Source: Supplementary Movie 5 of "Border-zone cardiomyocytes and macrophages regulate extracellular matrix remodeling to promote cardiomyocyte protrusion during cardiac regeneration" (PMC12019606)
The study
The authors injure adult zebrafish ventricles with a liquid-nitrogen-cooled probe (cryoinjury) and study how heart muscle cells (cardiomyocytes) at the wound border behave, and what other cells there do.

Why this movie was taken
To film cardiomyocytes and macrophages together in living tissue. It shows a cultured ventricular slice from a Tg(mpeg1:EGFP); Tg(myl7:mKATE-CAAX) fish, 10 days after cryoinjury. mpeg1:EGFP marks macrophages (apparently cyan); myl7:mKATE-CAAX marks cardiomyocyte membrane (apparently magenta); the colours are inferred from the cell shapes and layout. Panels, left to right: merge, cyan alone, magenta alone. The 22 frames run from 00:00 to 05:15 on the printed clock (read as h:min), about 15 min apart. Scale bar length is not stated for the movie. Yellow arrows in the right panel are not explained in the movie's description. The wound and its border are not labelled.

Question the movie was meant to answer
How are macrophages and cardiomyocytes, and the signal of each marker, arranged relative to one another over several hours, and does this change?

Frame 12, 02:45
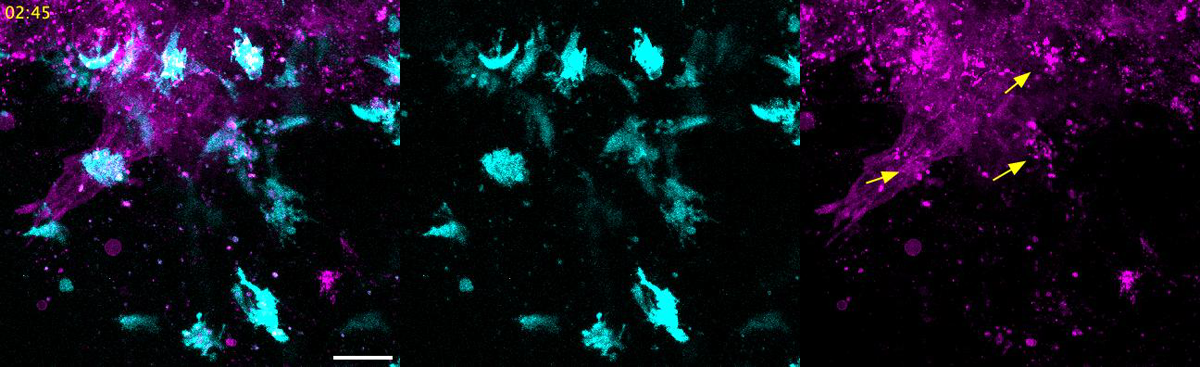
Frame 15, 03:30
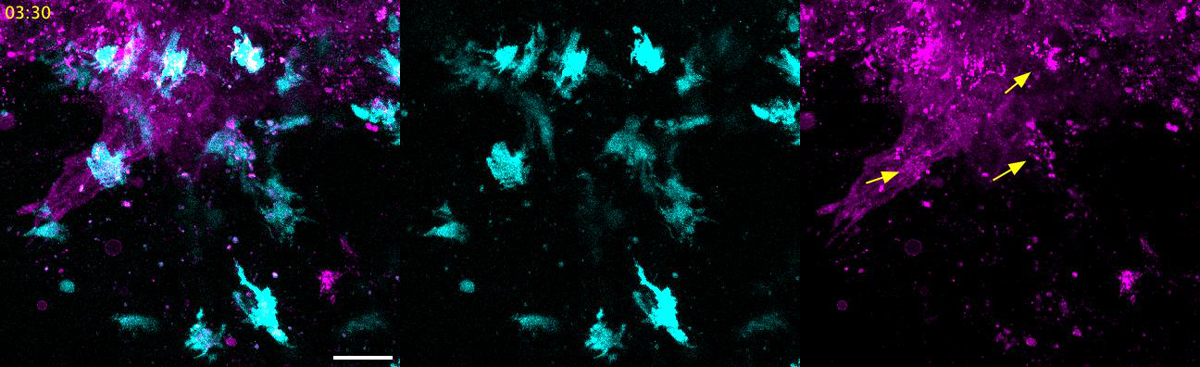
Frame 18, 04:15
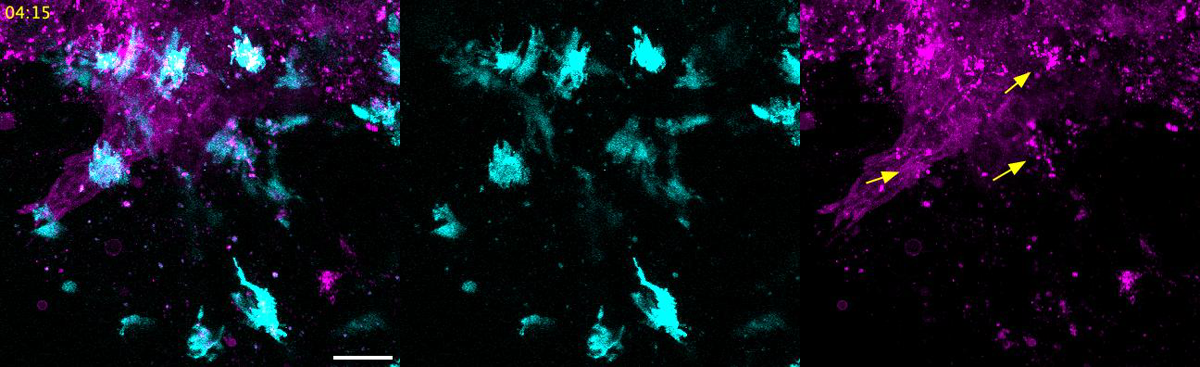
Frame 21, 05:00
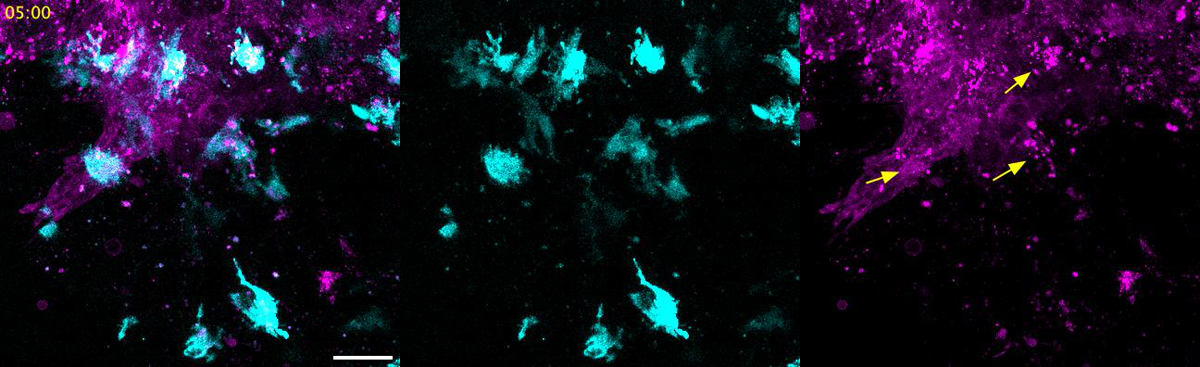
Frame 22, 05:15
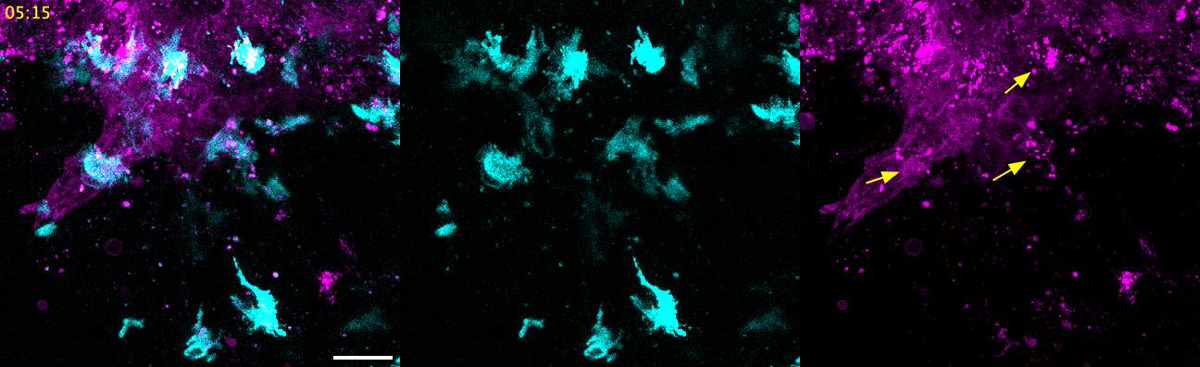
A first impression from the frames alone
A macrophage lobe gathers its mKATE puncta into one mass, then loses its EGFP and leaves the mass in place. Seen in frames: scattered mKATE puncta within the lobe's outline collect by 03:45 while EGFP still fills it. The lobe compacts by 04:00, most of its EGFP is gone by 04:15, and the mKATE mass stays put to the end. The nearer part does not swell. Inference: a macrophage carrying cardiomyocyte membrane may have died and leaked EGFP, or dropped its load and left the imaged depth. If so, cardiomyocyte material would be returned to the wound rather than permanently cleared. This is the best evidence in the movie that some mKATE puncta are handled by a macrophage rather than just overlapping it in depth.

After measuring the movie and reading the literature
Macrophage vanishes, leaving heart-muscle debris behind
In one of 18 debris-overlapping immune cells in a cultured slice of injured zebrafish heart, specks of heart-muscle membrane came together in a clump, the cell shrank and lost most of its fluorescence within 15 minutes, and the clump stayed in place; whether the cell died or left was not tested.

No death dye, depth data or lysosome marker exists for this movie, so why the cell vanished cannot be tested. What can be seen is one event.

Ten days after cryoinjury, macrophages at the wound border overlap specks of cardiomyocyte membrane; the paper reports such cells from this movie and Fig. 3B as a sign of close contact. Of 18 interior EGFP objects overlapping such specks in the first frame, one lost most of its EGFP in a single step and did not recover. It is the cell the first reader called a lobe; the touching cell keeps most of its EGFP, so I read it as a separate macrophage.

For three and a half hours it shows 3-7 shifting mKATE spots. At 03:45 they are one mass. So sharp a rearrangement occurs at only one other place in the movie. The cell then contracts with its total EGFP unchanged; at 04:15, 73% is gone, and a scrap stays on the mass until about 04:45. The mass remains to the end. Drift, bleaching and bleed-through do not explain this.

I think death with leakage of soluble EGFP is likeliest (about 55%), mainly because the cell contracted and brightened first, left a scrap, and no matching EGFP appears elsewhere in the field. Departure in depth after dropping the load remains open (about 25%).

Several results count against a stronger claim. The mass stopped changing at 04:00, before or with the EGFP loss, and similar freezing occurs at two other places, so stillness is not evidence of death. mKATE rose 43% as the mass formed, within its earlier range, so new material could have come into view. The specks lie inside the EGFP outline more than shifted controls do, but beyond 95% of shifts in only three of five frames. No EGFP-poor vacuole marks the mass. Internalisation is thus likely but not shown, and return of material to the wound is not shown at all.

Movie 7 contains two abrupt EGFP losses, one apparently visible without comment in Supplementary Figure 3A; Movie 6 is ambiguous, and neither shows cardiomyocytes. Slice culture itself raises cell death.

Live uptake of heart-muscle debris by macrophages is known in larvae, and one larval study saw macrophages leave the injured heart without dying. What is left as new is one adult macrophage disappearing from around its apparent load. A death dye, full z-stacks and 1-2 min sampling would decide it.

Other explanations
(1) Cell dropped its cargo and left the imaged depth, about 25%. For: z-range and projection are not stated; another cell at the right edge vanished and returned. Against: no matching gain in the field (16.9k vs 93.5k lost); contraction and a remnant first. (2) Mass was always outside the cell, overlapping in projection, and the cell left or died, about 15%. For: containment only partly beats shifted controls; mKATE rose 43% at 15->16, as if new material came into view; no vacuole. Against: puncta moved with the cell's frames and settled as it contracted. (3) Branch retracted into the near cell, under 5%: near EGFP fell 40.8->32.9. (4) Bleaching, drift, splice, bleed-through, under 5%: neighbours unaffected, mKATE unchanged as EGFP vanishes.

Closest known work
Nearest opened: PMC9616726 (passages), larval zebrafish heart, macrophages internalise pieces of myocardial debris live. Same: live uptake of heart-muscle material. Left as new: the loaded cell's disappearance with its mKATE mass left, adult cryoinjured slice, one event. Others opened: PMC12019606 (source), same cells, no fate found; PMC7604347 (passages), a few macrophages die at larval tail wounds, only reverse migration seen after heart injury (n=12 time-lapses), which speaks against the death reading though larval and in vivo; PMC13250125 (passages), microglial phagosomes fuse into one gastrosome; PMC8489017 (passages), slicing and culture raise cell death somewhat; PMC4553390 (passages), microglial engulfment, no dying loaded phagocyte found. Abstracts only: PMC13604069, PMC10820749.

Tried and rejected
Drift, bleaching, saturation, bleed-through, both-channel autofluorescence; sideways exit; retraction into the near cell. Freezing as proof of death: it is not a brightness effect (dimmed mass still 0.95-0.98) but it occurs elsewhere and starts at frame 17, before or with the loss, so I dropped it as key evidence. Vacuole test for internalisation: negative. No late return of EGFP to the mass by frame 22. Searches for cargo release and re-uptake gave mostly unrelated papers.

